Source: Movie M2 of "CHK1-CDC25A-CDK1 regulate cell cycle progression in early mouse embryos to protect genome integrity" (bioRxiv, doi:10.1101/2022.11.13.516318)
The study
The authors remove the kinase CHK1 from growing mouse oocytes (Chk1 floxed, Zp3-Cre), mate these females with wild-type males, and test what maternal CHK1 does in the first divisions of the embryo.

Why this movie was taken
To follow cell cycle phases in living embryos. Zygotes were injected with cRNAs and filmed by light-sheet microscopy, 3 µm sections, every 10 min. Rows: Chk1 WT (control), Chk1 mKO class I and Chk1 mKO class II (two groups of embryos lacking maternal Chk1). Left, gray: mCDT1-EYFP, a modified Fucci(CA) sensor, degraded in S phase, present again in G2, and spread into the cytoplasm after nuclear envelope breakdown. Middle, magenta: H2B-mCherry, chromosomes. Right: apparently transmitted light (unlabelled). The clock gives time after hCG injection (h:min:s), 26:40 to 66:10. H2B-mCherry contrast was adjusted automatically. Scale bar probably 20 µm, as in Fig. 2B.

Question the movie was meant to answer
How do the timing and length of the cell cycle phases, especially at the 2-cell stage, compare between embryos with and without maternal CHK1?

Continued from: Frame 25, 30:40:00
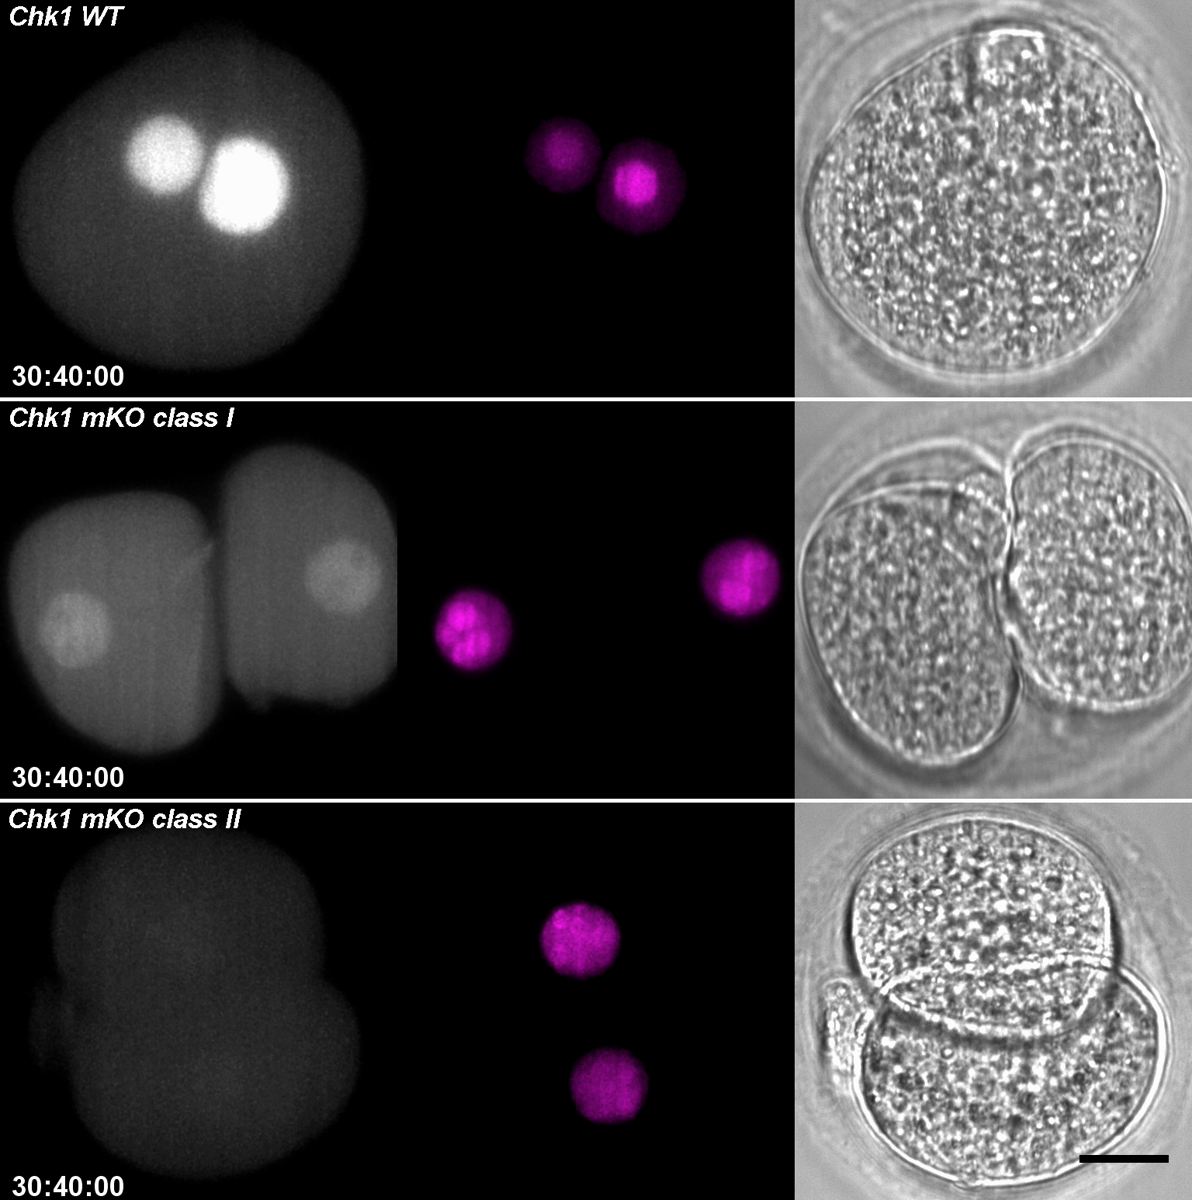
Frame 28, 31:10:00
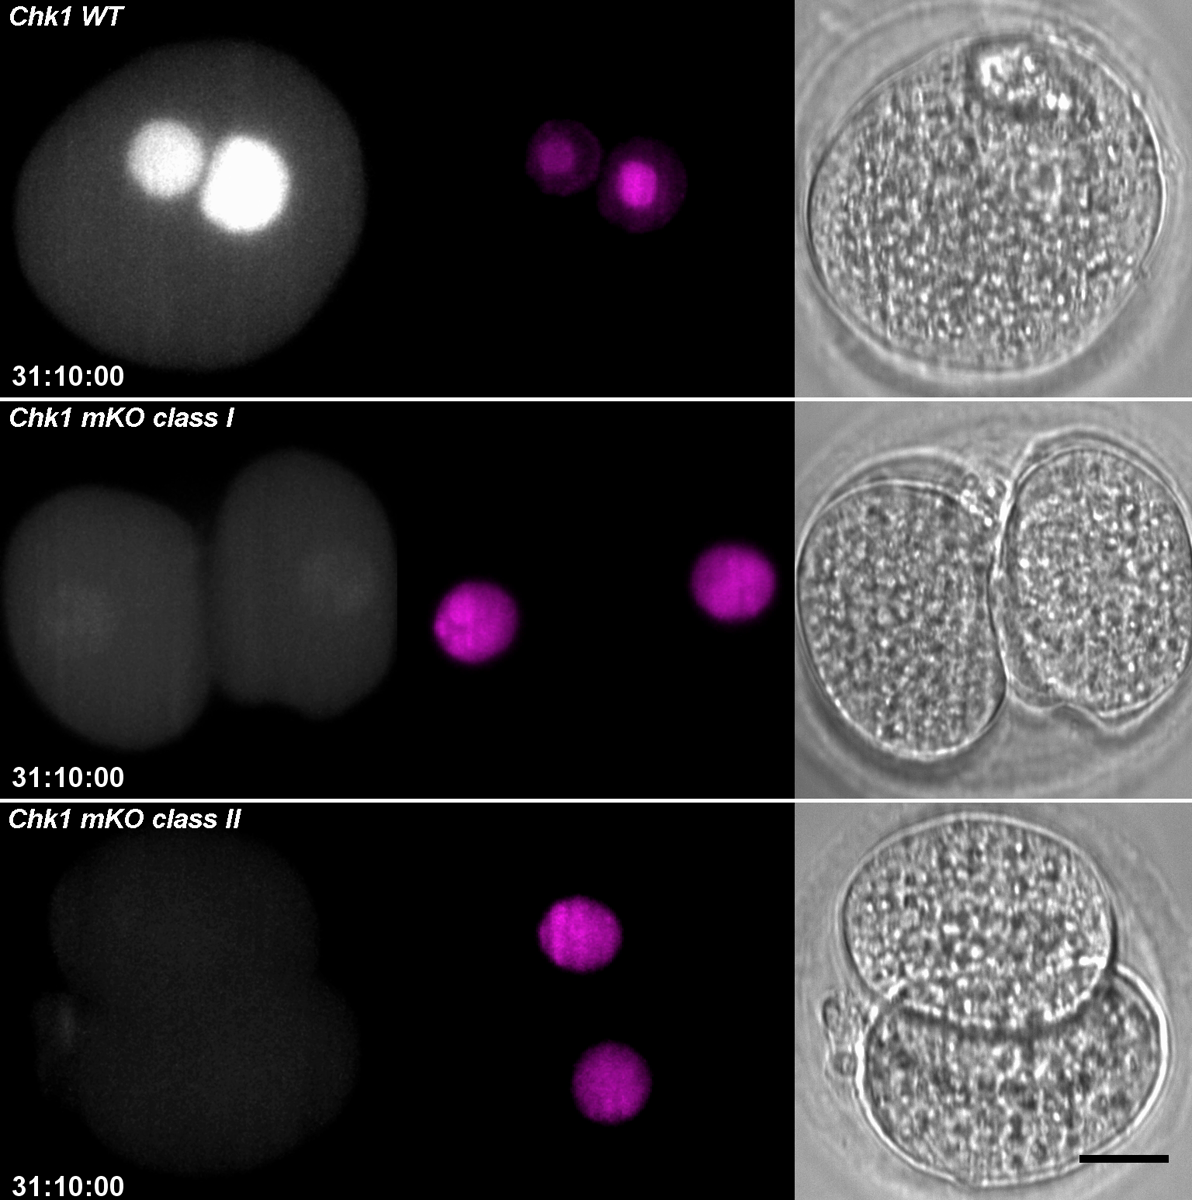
Both embryos lacking maternal CHK1 are progressing through the second S phase, and class I is catching up with class II in clearing its replication-sensitive sensor. In class I, mCDT1-EYFP fades steadily in nucleus and cytoplasm together, until the nuclei are barely distinguishable at 31:10. The whole-cell decline fits a nuclear sink: imported sensor is destroyed at replicating DNA faster than translation replaces it. Photobleaching is an unlikely main cause, because the control's sensor stays bright.

The class I nuclei also swell slightly, and their distinct H2B clumps blend into a more even signal. This weakens the earlier suggestion that the clumps were re-forming nucleolus precursor bodies; they were more likely incompletely decondensed chromatin. The sensor streak between the sisters disappears too, but sensor loss alone could hide a persisting midbody.

Class II stays sensor-poor, so replication probably continues there. The control zygote remains in G2: its pronuclei stay sensor-rich and separate, and its central H2B bodies show no sign of dissolving.

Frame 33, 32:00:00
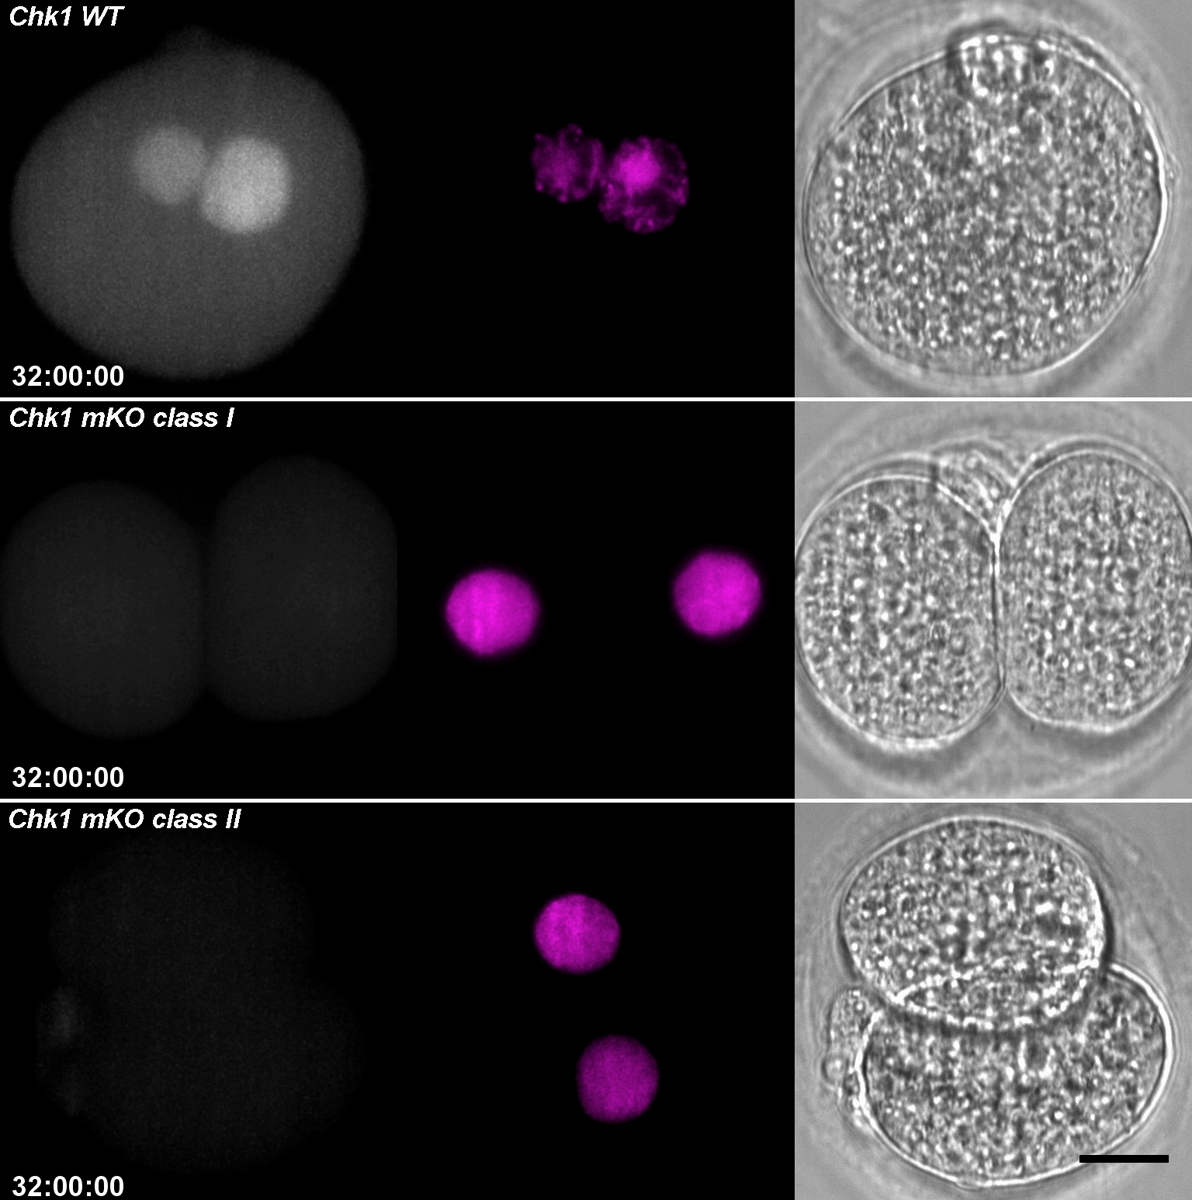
The control zygote is now starting its first mitosis, about 4 h 40 min after class I reached the same step. Chromatin thickens first, from faint irregularities around 31:20-31:30 to distinct threads at 31:50, while mCDT1-EYFP is still concentrated in the pronuclei. By 32:00 the sensor has fallen sharply in both and risen in the cytoplasm, so it is leaking out rather than being degraded as in S phase. The pronuclei stay round and sensor-enriched, so CDK1 is probably opening nuclear pores before full envelope breakdown. The control spent at least 4.5 hours in apparent G2, a delay compatible with a CHK1-dependent brake. This is one embryo, however, and in another movie of the same study the control lagged the mutants by only about half an hour, so later fertilisation or embryo-to-embryo variation may explain much of the gap.

Class I loses its last visible nuclear sensor and remains in S phase with class II. Its nuclei enlarge and move toward the blastomere centres, probably by cytoskeletal centring, while the sisters flatten against each other. Neither mutant shows sensor returning, so G2 has not visibly begun.

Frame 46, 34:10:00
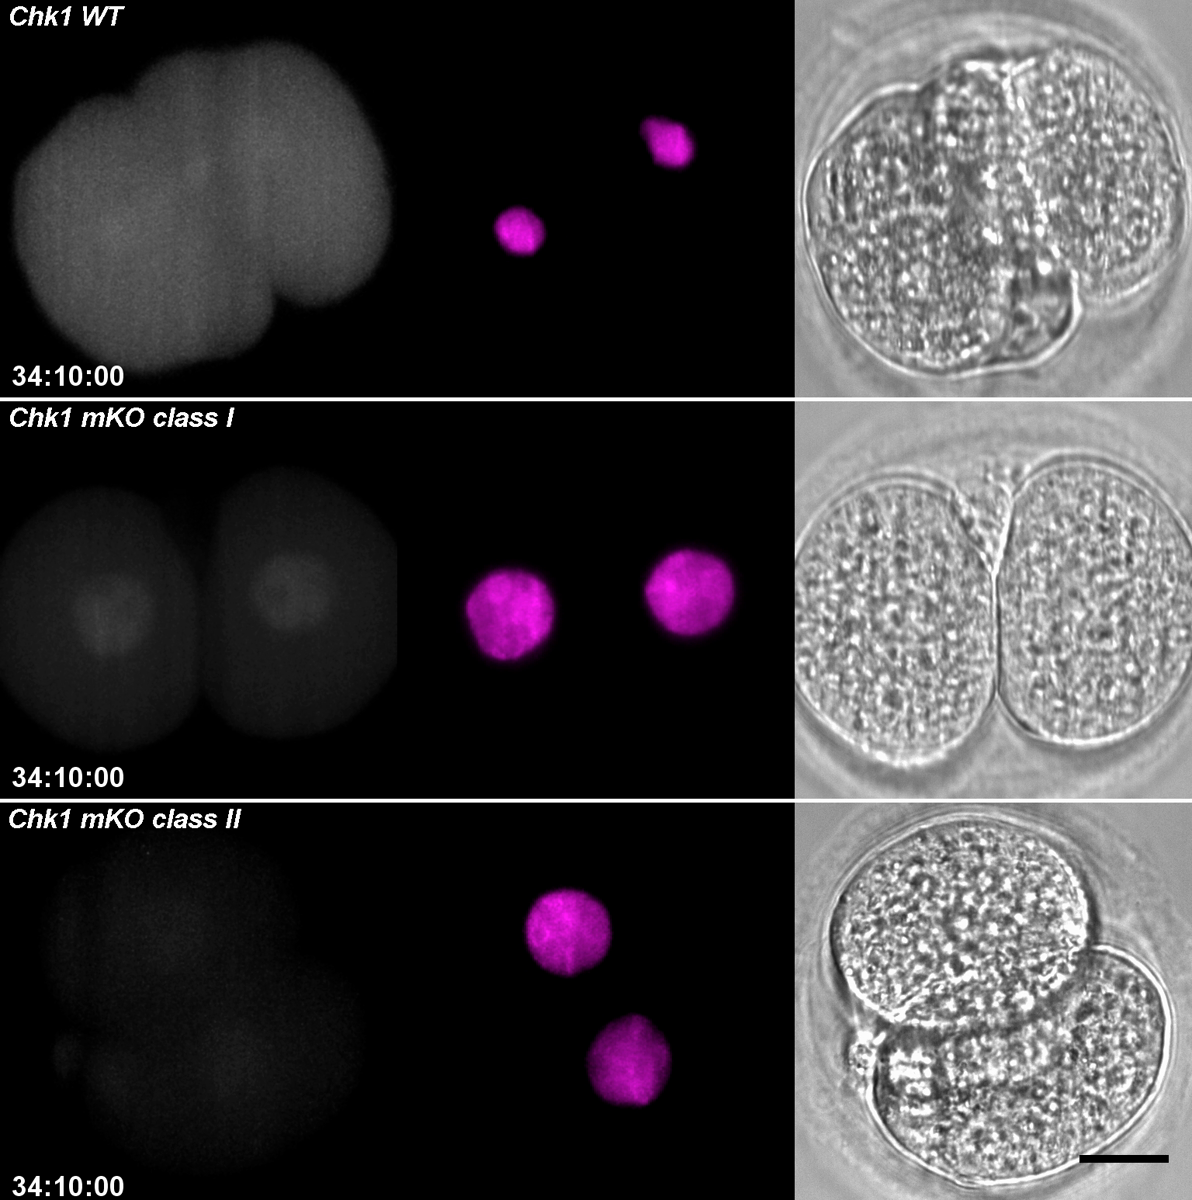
The control zygote completes its first anaphase and is dividing, while class I enters G2 of the 2-cell stage. In the control, envelope breakdown by 32:20 releases two chromosome groups, which join by 32:40. They separate between 33:40 and 33:50 as the cortex begins to indent; by 34:10 the furrow is deep and the chromatin compact. Breakdown to anaphase takes about 80-100 minutes, like the mutants' roughly 90, so their lead arose before mitosis. mCDT1-EYFP stays mainly cytoplasmic, so the nuclei have barely begun to import.

In class I, nuclear mCDT1-EYFP returns faintly by 33:00 and rises in both sisters by 33:30. Replication-coupled destruction has probably ended, giving an S phase of roughly 2.5-3 hours. Sensor-poor patches in the nuclei are probably nucleolus precursor bodies.

Class II, which entered S phase first, regains sensor later: it is barely detectable in both nuclei from about 33:30 and still faint at 34:10. The classes may now be diverging, with class II replicating longer by an hour or so, although its weaker sensor could hide an earlier start.

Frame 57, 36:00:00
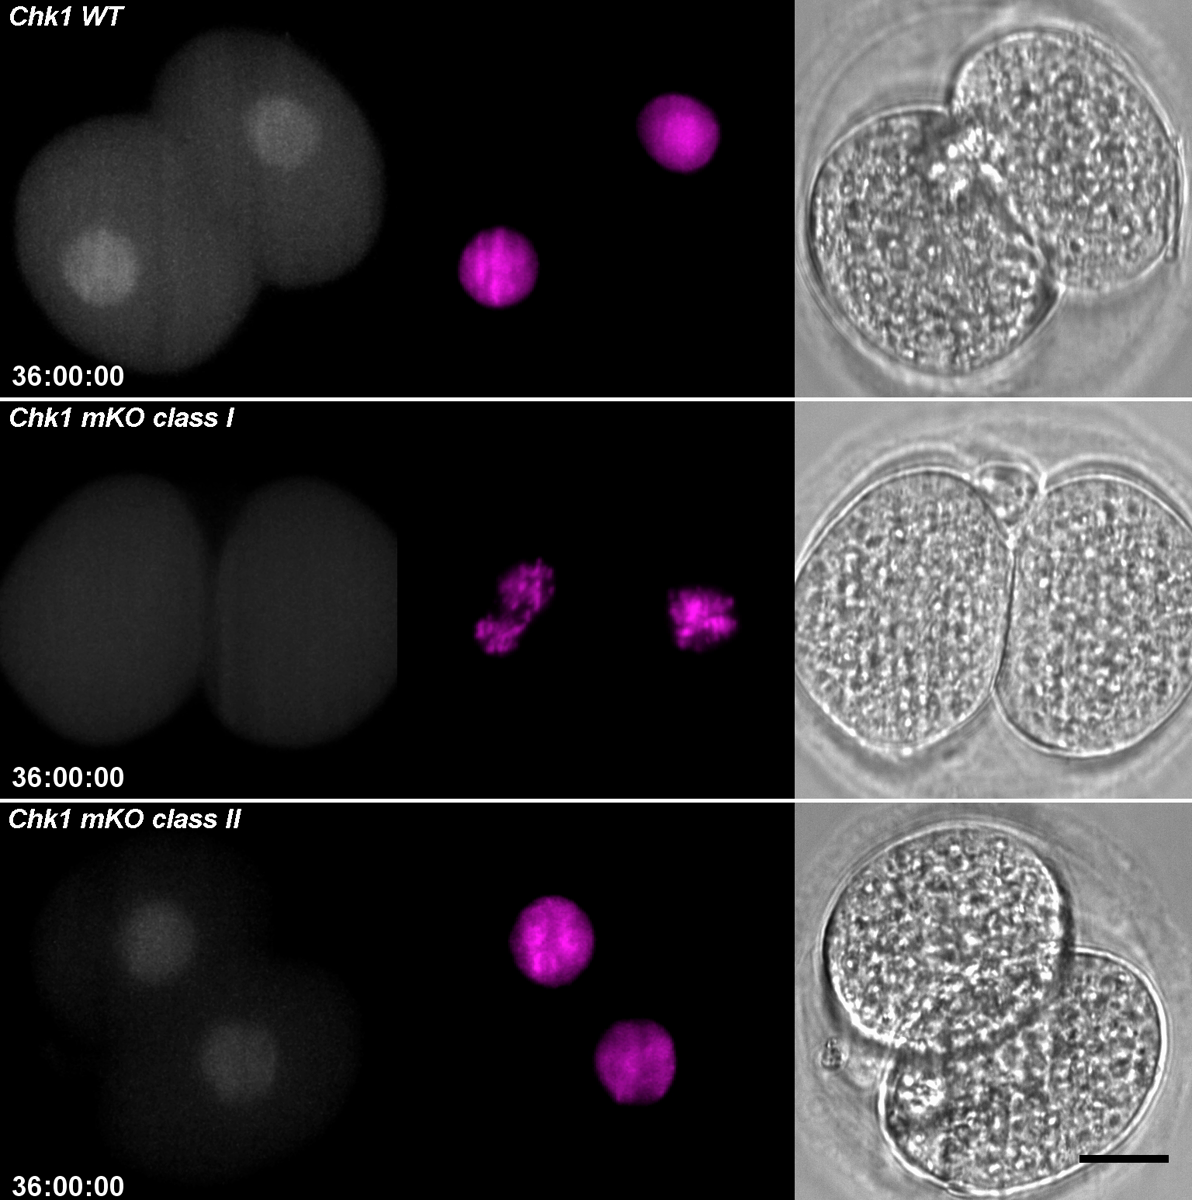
Class I has entered its second mitosis after only about 1.5 hours of visible G2, while the control is just beginning its second S phase. In class I, chromatin forms threads and nuclear mCDT1-EYFP disperses by 34:30; by 34:40 the chromosomes are compact, irregular clusters, so the envelopes have broken down. In normal mouse embryos, 2-cell G2 lasts many hours and spans major zygotic genome activation. Losing maternal CHK1 has probably released CDK1 here. One blastomere forms a plate-like mass by 35:10-35:40, but at 36:00 it is elongated and nearly divided in two. This could be early anaphase, a turned plate or misalignment; its sister remains clustered.

Class II's nuclear sensor, detectable since about 33:30, is clear by 35:00 and keeps rising over uncondensed chromatin, fitting G2 after roughly 3.5-4 hours of S phase, an hour longer than class I's. The classes diverge most in G2: class II stays in it while class I divides.

The control reloads sensor by 34:30, then loses most of it between 35:20 and 35:40 as replication starts, after a G1 of about 1.5 hours, much like the mutants'.

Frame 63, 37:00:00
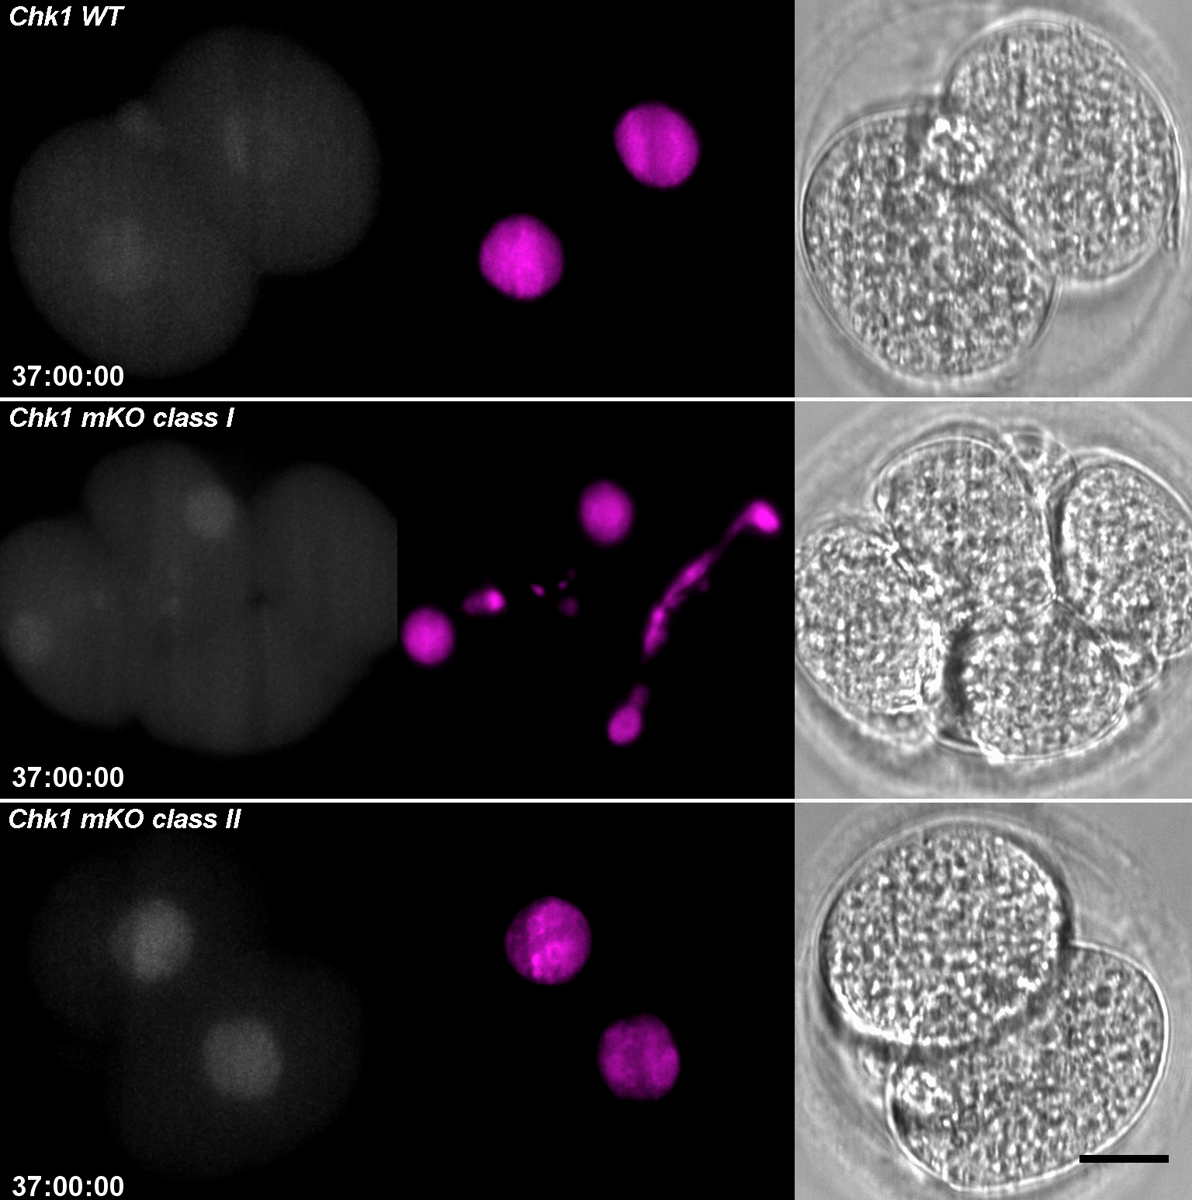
Class I divides to four cells but fails to separate its replicated chromosomes cleanly, the first visible cost of its early second mitosis. The elongated mass at 36:00 was early anaphase, about 80-90 minutes after envelope breakdown: its ends move apart by 36:10, leaving H2B-mCherry-positive chromatin between them. A furrow cuts across by 36:20. The bridge thins, then breaks up by 36:50-37:00 into pieces outside the round daughter nuclei, which could become micronuclei. The sister blastomere enters anaphase about 30 minutes later, by 36:30, and its chromatin is still stretched in a thick, continuous bridge at 37:00.

Such bridges fit sister DNAs still joined by unreplicated or entangled regions, probably because CDK1 was activated too soon. The sensor's return at 33:00-33:30 therefore need not have meant that replication was complete. The first daughter nuclei reload mCDT1-EYFP, so G1 begins despite the damage.

Class II's sensor keeps rising in intact nuclei with mottled chromatin, so G2 continues. The control's sensor falls nearly to cytoplasmic levels as S phase proceeds.

